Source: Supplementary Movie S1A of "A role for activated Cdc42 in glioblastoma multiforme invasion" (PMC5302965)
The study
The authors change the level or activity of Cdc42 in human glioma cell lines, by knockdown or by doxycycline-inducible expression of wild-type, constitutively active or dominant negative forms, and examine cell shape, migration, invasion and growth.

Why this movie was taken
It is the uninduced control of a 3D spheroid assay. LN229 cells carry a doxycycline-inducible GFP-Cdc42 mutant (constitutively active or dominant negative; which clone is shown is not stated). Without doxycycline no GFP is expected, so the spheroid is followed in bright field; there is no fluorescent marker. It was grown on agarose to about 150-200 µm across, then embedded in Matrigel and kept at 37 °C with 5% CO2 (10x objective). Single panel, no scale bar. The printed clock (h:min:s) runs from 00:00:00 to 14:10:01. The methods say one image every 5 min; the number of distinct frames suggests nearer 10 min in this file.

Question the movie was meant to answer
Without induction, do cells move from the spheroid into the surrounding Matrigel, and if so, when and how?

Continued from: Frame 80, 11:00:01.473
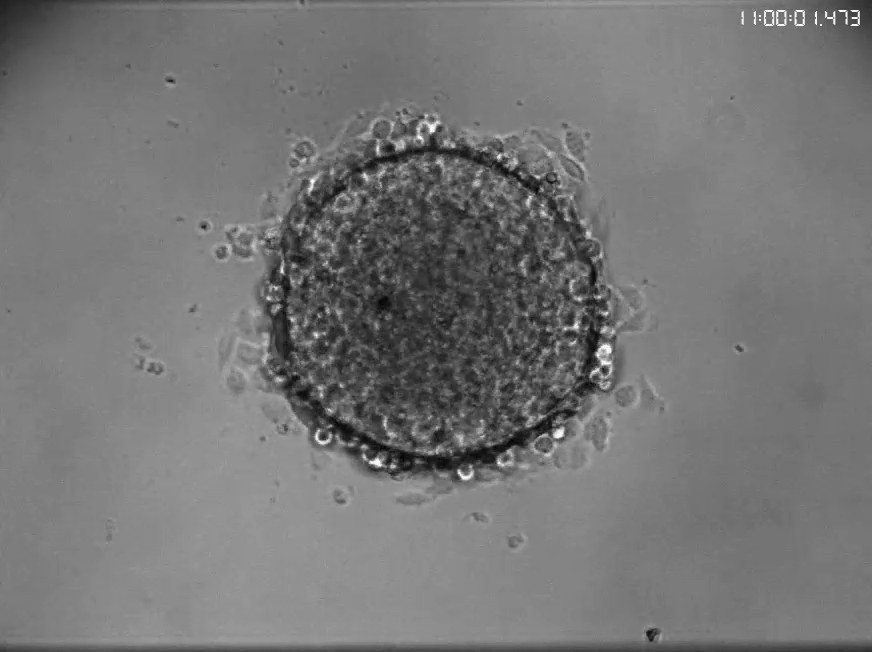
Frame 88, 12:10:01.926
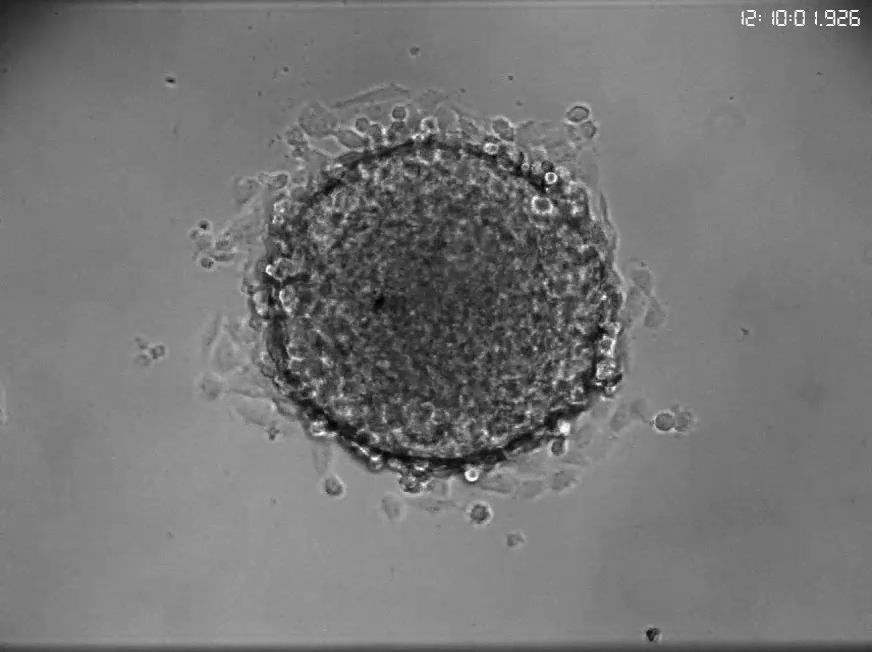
LN229 outgrowth has changed from a few leading cells to a nearly complete, loose collar around the mass. Flat, elongated cells now fan out at the top, left and lower left and along the lower edge, many still near neighbours but none in a tight strand. The cells are probably pulling free of weakened contacts as integrin-based traction grows. Because so many spread thinly in about the same plane, crawling along a firm surface remains as plausible as invasion through gel.

The spreading cells also act on what lies in their path. Below the mass, a loose particle that had not moved for hours vanished between 11:30 and 11:40, as a spread cell reached it and gained a dark, textured patch. At the upper left, a round body that had been still since about 7:00 was touched by a spreading cell at about 11:10 and then began to shift with it, while its untouched neighbour stayed put. The cells may be taking up, sticking to or pushing these bodies. In other aggregates spreading on surfaces coated with particles, the outer cells internalise them (PMC5691206), but uptake is not shown here.

The front does not simply stay stretched. The textured cell below the mass rounded up by 12:10. The pointed lower-right leader was spindly until about 11:50, but a round cell and a textured neighbour occupy its place from 12:00. Two rounded bodies also replace spread material at the upper right by 12:10. Rounding for division or retraction could explain any of these.

The mass is wider still, and its smooth boundary is increasingly broken by cells at its left and right edges, which fits flattening and edge cells loosening outward, though focus contributes.

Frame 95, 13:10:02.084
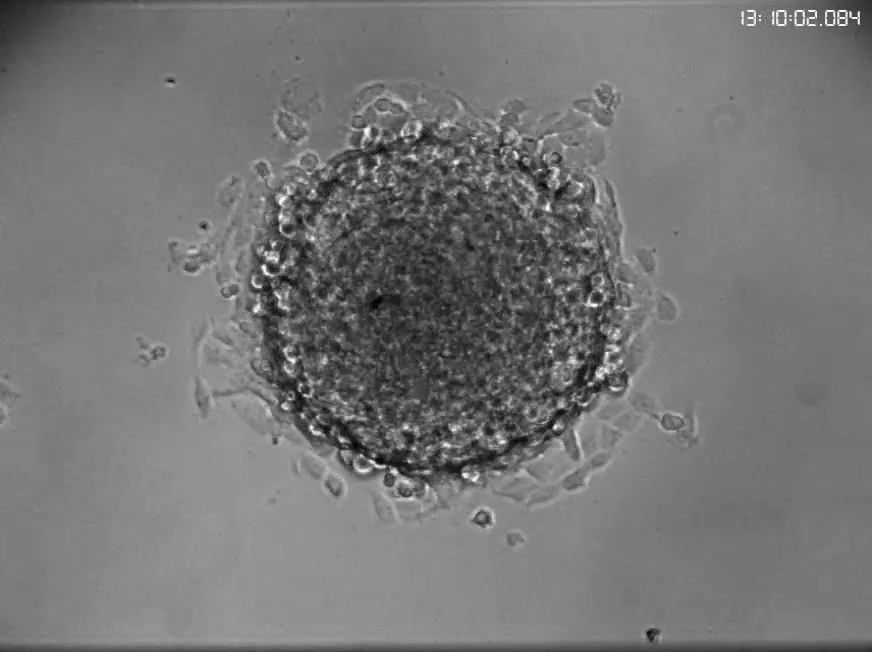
LN229 outgrowth is now filling in and spreading more than racing outward, and one cell in it has probably divided. At the top edge, a rounded, oval cell lengthened and became waisted at 12:40; by 12:50 two similar bodies lay apart, and both were flattening by 13:10. Rounding, constriction and re-spreading in that order fit cytokinesis, although two stacked neighbours moving apart cannot be wholly excluded without a nuclear marker.

The upper-right pair, rounded at 12:10, behaved differently: it looked irregular again within about ten minutes and ended about one cell width farther out as a cluster of two or three. No division is visible there, so retraction and renewed spreading fit better. The lower-right leader has likewise become less round with little net advance, so these cells probably cycle through adhesion, contraction and re-spreading.

Other cells are joining or leaving. A rod-like cell has extended outward from the lower-right edge since about 12:20, and flat cells beside it form a looser second rank. The upper-left group, still carrying the round body it met earlier, has moved farther out, with only thin, stretched cells or processes between it and the mass.

The mass has stopped widening clearly, and more round cells crowd its left and right rim. Its dark interior spot hardly moved, which makes a large roll unlikely and favours surface loosening, though focus still contributes. Gel invasion and surface crawling remain unresolved.

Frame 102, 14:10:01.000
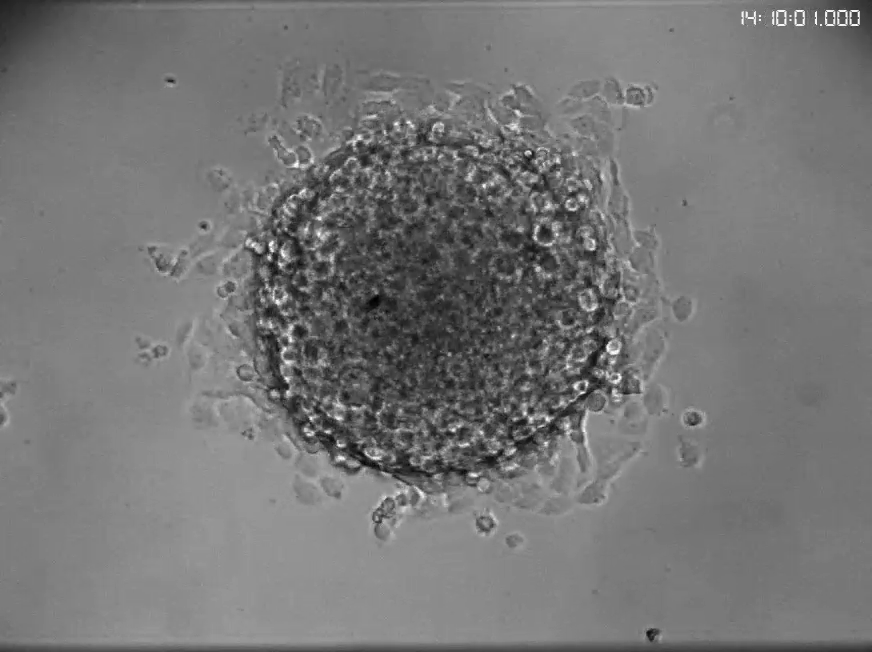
LN229 cells are still dispersing as individuals and loose groups, and the outermost ones are losing contact with followers. The lower-right leader and its textured neighbour were touching at 13:10; by 14:00 a gap separated them, one rounded and slightly farther out, the other textured. Weak cell-cell contact and repeated adhesion and contraction would explain this; the rounding could be pre-division, but this leader is not seen to divide. At the upper right, the lead cluster advanced about one cell width or slightly more with others trailing, and a string of round cells at the bottom moved out, mostly after 13:40. Nearby bodies that no cell has touched hardly moved, which argues against simple drift, though passive release of the round string remains possible.

At the upper left, the group has carried its round body outward by about three cell widths since 11:30, past a neighbour that never moved. Cells there are evidently gripping something firm enough to push or pull against, unless the body is itself a live cell now crawling with them.

The mass has barely widened, while more round cells show across it, mainly at the end, probably partly through refocusing.

Overall, cells began to emerge without doxycycline after a lag of about eight to eight and a half hours from the start of recording. Endogenous Cdc42 may contribute, but this is untested here, and true Matrigel invasion remains unproven.

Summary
This LN229 spheroid is held together by cell-cell adhesion. To leave it, cells must grip their surroundings, extend protrusions, pull and loosen contacts, probably using integrins, actin-myosin and endogenous Cdc42, none of which is visible here. For about eight hours, rim cells stayed mostly round and none clearly invaded. The mass shifted slightly, mostly in the first 50 min and largely stopping by 1:30, while loose bodies drifted past; changes at its surface fitted small rolls or refocusing at least as well as loosening. A flat sheet grew out at the upper right from about 8:00, and smaller processes appeared at several other sites by 8:40. They were obvious around much of the rim by 10:00. By 11:00 flat cells lay around the mass, some nearly separate, and by 12:10 they formed a loose collar. The edge of the mass became smooth and dark from about 8:10 and widened, from about 6% beyond its starting radius at 9:00 to about 14% by 12:00, before cells broke it up. Spreading cells met loose bodies, which vanished into them or moved with them. Up to 14:10 cells kept dispersing singly or in loose groups, with repeated rounding, some re-spreading and one probable division at 12:40-12:50.

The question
The movie answers partly. Without doxycycline, cells do leave the spheroid: none is clearly outside at 7:10, extensions start at about 8:00-8:40, and 10:00, 11:00, 12:10 and 14:10 show progressive outgrowth. The lag counts from the start of recording, because the delay after embedding is not given. Cells leave as flattened individuals and loose groups, without tight strands, and the lower-right leader lost contact with its neighbour by 14:00. Whether they penetrate Matrigel or crawl along a surface beneath is unresolved, since one bright-field plane gives no depth. Absence of the mutant is assumed, and this movie alone does not test Cdc42. In the study's two fluorescent companion movies, apparently the active and the inactive mutant in that order, one spheroid has more scattered cells around it by about 4-5 h and the other shows little dispersal by 15 h. Each is a single spheroid imaged differently, so the lags cannot be compared directly.

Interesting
First, extensions appeared at several sites within about 40 minutes after a long lag. Rim cells may share a trigger, such as matured adhesions or the mass touching a firm surface. In other work LN-229 invasion into Matrigel was reduced by integrin blockade and by an MMP-2/-9 inhibitor (PMC2376852). Confidence in the timing is moderate, in the cause low. Integrin blockade and side-view imaging would test it.

Second, the mass widened while flat cells spread round it. Cell aggregates on adhesive surfaces spread in this way, sending out a one-cell-thick film as grip on the surface outweighs cohesion, and outer cells of such films can swallow particles (PMC5691206). Here one particle disappeared into a spread cell at 11:30-11:40, and a round body was carried outward by about three cell widths. Confidence in the contacts is moderate to high, in uptake or surface wetting low to moderate, because focus and growth could also widen the mass. Time-lapse z-stacks and labelled beads would distinguish these.

Third, several outgrowing cells rounded. At the top edge one became waisted and was replaced by two flattening bodies, probably a division, whereas the upper-right pair simply spread again farther out. Rounding may therefore reflect division in some cells and an adhesion-contraction cycle in others. Confidence is moderate for the division and low for the cycle. Labelled histone and actin would separate them.

